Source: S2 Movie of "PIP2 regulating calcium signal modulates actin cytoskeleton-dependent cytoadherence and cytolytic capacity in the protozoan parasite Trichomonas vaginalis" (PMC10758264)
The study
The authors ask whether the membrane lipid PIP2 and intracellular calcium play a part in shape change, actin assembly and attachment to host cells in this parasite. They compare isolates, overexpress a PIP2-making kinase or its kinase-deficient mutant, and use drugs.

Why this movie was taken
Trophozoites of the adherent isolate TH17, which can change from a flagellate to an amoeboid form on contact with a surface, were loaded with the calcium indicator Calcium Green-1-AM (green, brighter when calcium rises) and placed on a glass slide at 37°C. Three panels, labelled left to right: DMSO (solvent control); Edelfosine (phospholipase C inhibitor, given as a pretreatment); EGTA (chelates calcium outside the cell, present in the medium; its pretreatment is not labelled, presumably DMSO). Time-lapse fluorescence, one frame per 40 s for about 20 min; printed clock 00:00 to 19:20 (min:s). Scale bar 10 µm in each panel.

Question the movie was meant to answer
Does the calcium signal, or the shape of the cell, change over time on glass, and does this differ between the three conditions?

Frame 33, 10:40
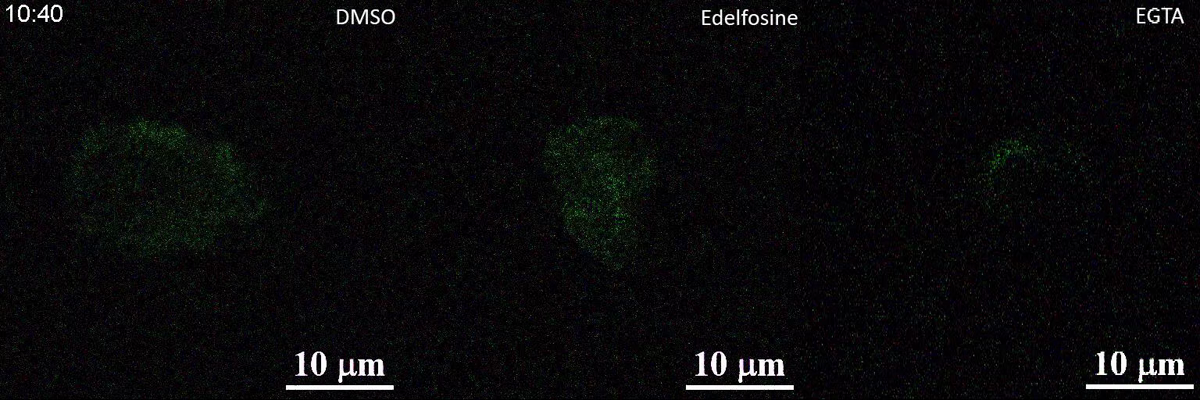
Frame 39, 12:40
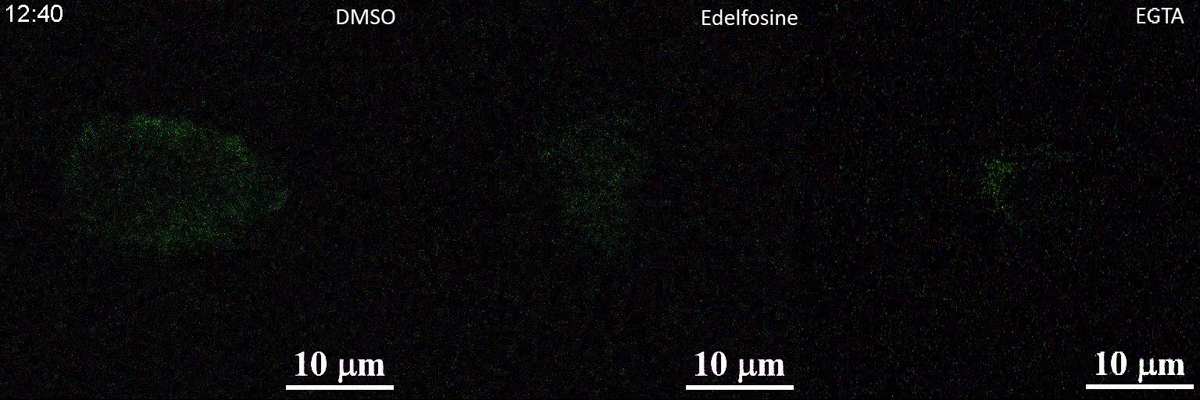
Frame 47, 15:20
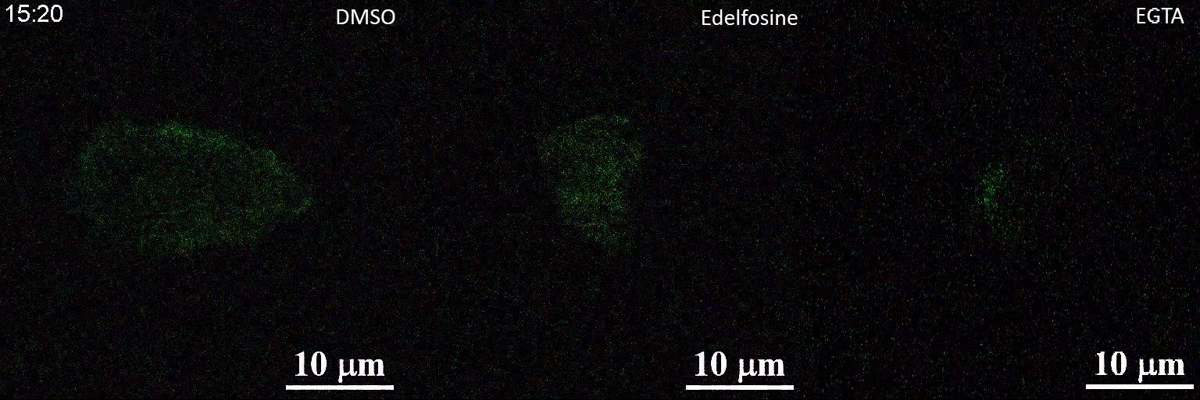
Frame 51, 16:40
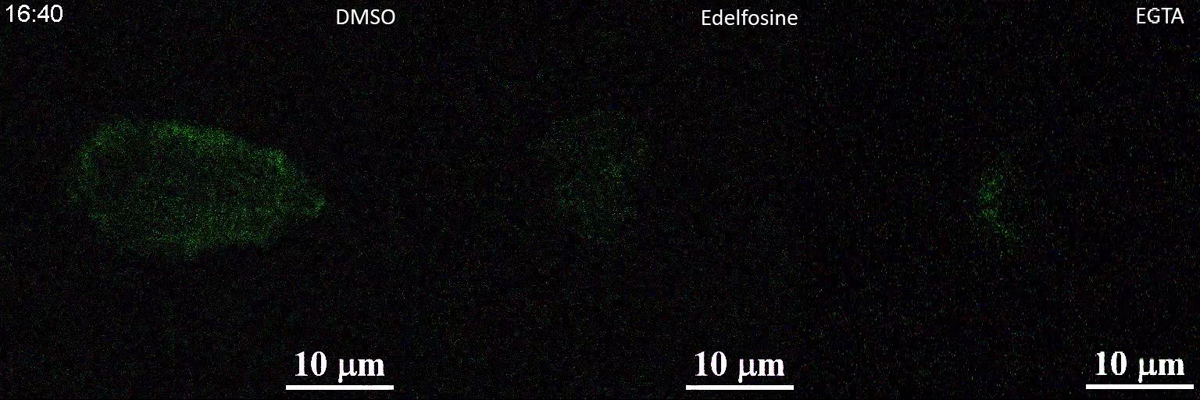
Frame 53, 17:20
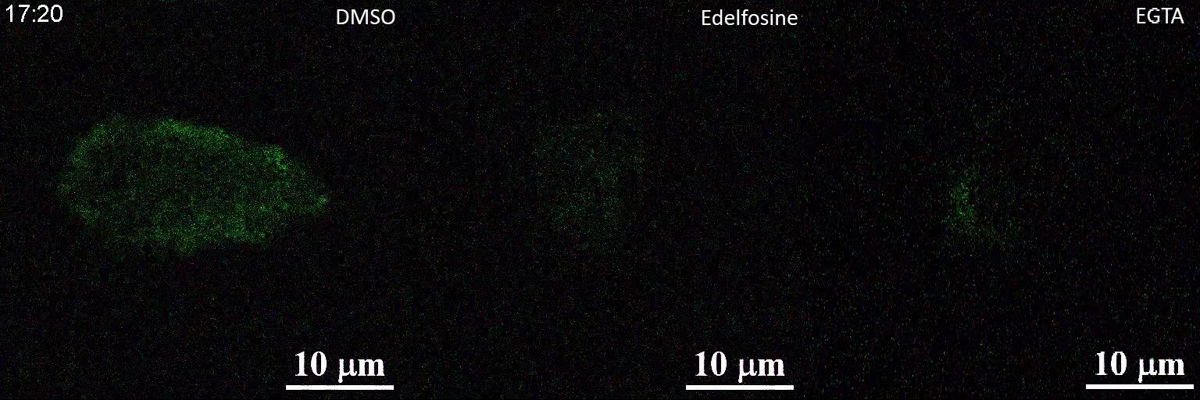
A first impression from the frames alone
Elongation comes first and the cell-wide Calcium Green rise comes late, levelling off as elongation stops. Seen: the cell goes from about 11 µm and rounded to roughly 22 µm long by 15:20 with only a slow signal gain. The signal then climbs about 2.4-fold by 18:00, in margin and interior alike, and plateaus at 18:40-19:20 while length stays at 26-27 µm. Inference: a large global calcium rise is unlikely to start spreading in this cell. It could follow from spreading (membrane stretch, larger contact area, store depletion with entry) or serve a later step such as stabilising adhesion or stopping protrusion. A small, local or sub-40 s early trigger could be missed, and continuing dye de-esterification or an increase in excitation are rivals. This order differs from the simplest 'calcium signal, then shape change' model.

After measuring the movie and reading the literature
Calcium dye jumps late in one spreading parasite
In the only untreated parasite filmed (1 of 1), three quarters of the lengthening came before the calcium-dye signal rose sharply about 15 to 16 minutes in, but the signal had slowly doubled alongside the lengthening, the cell kept lengthening during the jump, and the movie cannot prove that the jump is calcium.

This rests on one cell. No repeat, calcium-insensitive dye or excitation reference exists, so cause and even the identity of the signal as calcium are untested.

When this adherent trichomonad meets glass it flattens and stretches, and the authors propose that calcium, released after PIP2 cleavage, drives that change. The first reader saw the control cell stretch first and brighten later.

For the large rise, the order holds in 1 of 1 DMSO cells. With a threshold scaled to each frame's brightness, length goes from 12.4 to 23.5 µm by 15:20 and 26.5 µm by 18:00. Mean dye signal turns upward at 15.1-15.8 min in every fit and grows 2.35-fold, in rim and interior alike. Three quarters of the lengthening but under a quarter of the signal gain preceded the turn. Re-rendering frames brighter or dimmer left length unchanged.

Several measurements go against the stronger reading. The mean signal had already doubled during the first 15 minutes. Extension did not stop before the jump: it ran at 1.15 µm/min during it, no slower than before. The final 'plateau' still gained 9%, and the length stall rests on three points.

Is it calcium? About even. Display stretch and detector gain are unlikely, and the cell edge does not sharpen, as it would if focus had improved. But excitation is not excluded. The edelfosine cell doubles in six isolated frames to nearly one level, and the EGTA cell brightens 1.75-fold at almost the same clock time as the DMSO cell, although it also spreads and moves then. The edelfosine cell does not drift, which argues against one shared lamp change. The authors' fixed-cell counts show a similar 2.6-fold rise at 30 min, blocked by edelfosine or BAPTA-AM and not significant with EGTA.

The order does not contradict the drug evidence that calcium is needed: a small, local or earlier signal could suffice, and recording began with the cell already 12 µm across. Stretch-activated entry has precedent in Dictyostelium, and trichomonads carry putative Piezo genes; neither is tested here. A title cited in a check reports the reverse order in neutrophils.

The paper gives endpoints only in the figures showing this experiment, Fig 4C and S8; I found no discussion of order. What is left as new is the timing in one cell: a reason to reanalyse more recordings, not a finding.

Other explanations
1. Excitation or exposure change, about 22%. For: background is mostly detector noise and cannot report excitation; the edelfosine cell doubles in six isolated time points to almost one level (19.9-21.9 against about 10) with unchanged background, as an instrument jump would (true transients also possible); the EGTA cell rises x1.75 at the same clock time. Against: the edelfosine cell does not drift (x1.04), and the sizes differ. Whether panels share a lamp session is undocumented.
2. Focus or flattening as main cause, about 15% for the jump (more for the slow early gain, which tracks area). Against: the cell edge does not sharpen during the jump, it softens slightly (20-80% width 0.61 to 0.70 µm); deliberate blurring is detected (0.88 to 1.59 µm). Rim/interior contrast is unchanged and area grew only 16%. The slight softening means a small focus or thickness change is not excluded.
3. Continuing dye de-esterification, about 5%: may feed the slow gain; abrupt onset argues against it for the jump.
4. Late damage or light-induced calcium overload, about 8%: late, global, ends with stalled extension, no recovery filmed. Against: outline intact to the last frame. S7 viability tests drugs, not illumination, and does not settle it.
5. Brightness-biased length: rejected.
6. Display stretch or detector gain: rejected.

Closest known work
Nearest: PMC10758264 (source, opened). Same isolate, dye and roughly 2.5-fold rise; endpoints only. Left as new: only the timing of the large rise relative to length, in 1 cell.
PMC7007555 (opened): in Dictyostelium, imposed load raises calcium in 20-25 s via Piezo and external calcium, so deformation then calcium is a known kind of event in amoeboid cells; there fast, transient and imposed.
PMC2877796 (opened): neutrophil model; its reference list gives Kruskal 1986, titled 'Spreading of human neutrophils is immediately preceded by a large increase in cytoplasmic free calcium' (original not opened). Opposite order.
PMC10942591 (passages opened): T cells, Piezo1 recruitment follows adhesion and tension, then local calcium influx.
PMC11796385 (passages opened): same group, Calcium Green in fixed T. vaginalis; no live timing found.
PMC10434240 (passages opened): TH17 becomes amoeboid within 10 min on glass; no calcium imaging in passages found.
PMC3681921 (passages opened): putative Piezo homologues in the T. vaginalis genome, function untested.
PMC7205191 (passages opened): Entamoeba calcium review, nothing on this order in passages read.
Ten searches found no report of this order in a trichomonad; that is limited to this index.

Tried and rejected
Fixed-threshold length: inflated late (29.2 against 26.5 µm at 18:00), replaced by a relative threshold. First adaptive mask failed in dim early frames. Axial half-profile length agrees with the late gain but is noisy early. 'Calcium leads length in the first minutes' dropped: too close to noise. Length breakpoint at 16.9 min dropped: weak slope change. 'EGTA cell shows no late gain', held in my earlier draft, is wrong: integrated signal 409 (frames 41-47) to 792 (55-59), against 432±134 before 16:00, and brightness x1.75; it had reached 12.6 and 12.5 in two earlier single frames. Edelfosine integrated signal outside flashes 578 to 729 (SD 105), not a clear rise. Focus sharpening as the cause of the jump: edge-width test negative, with a working positive control.

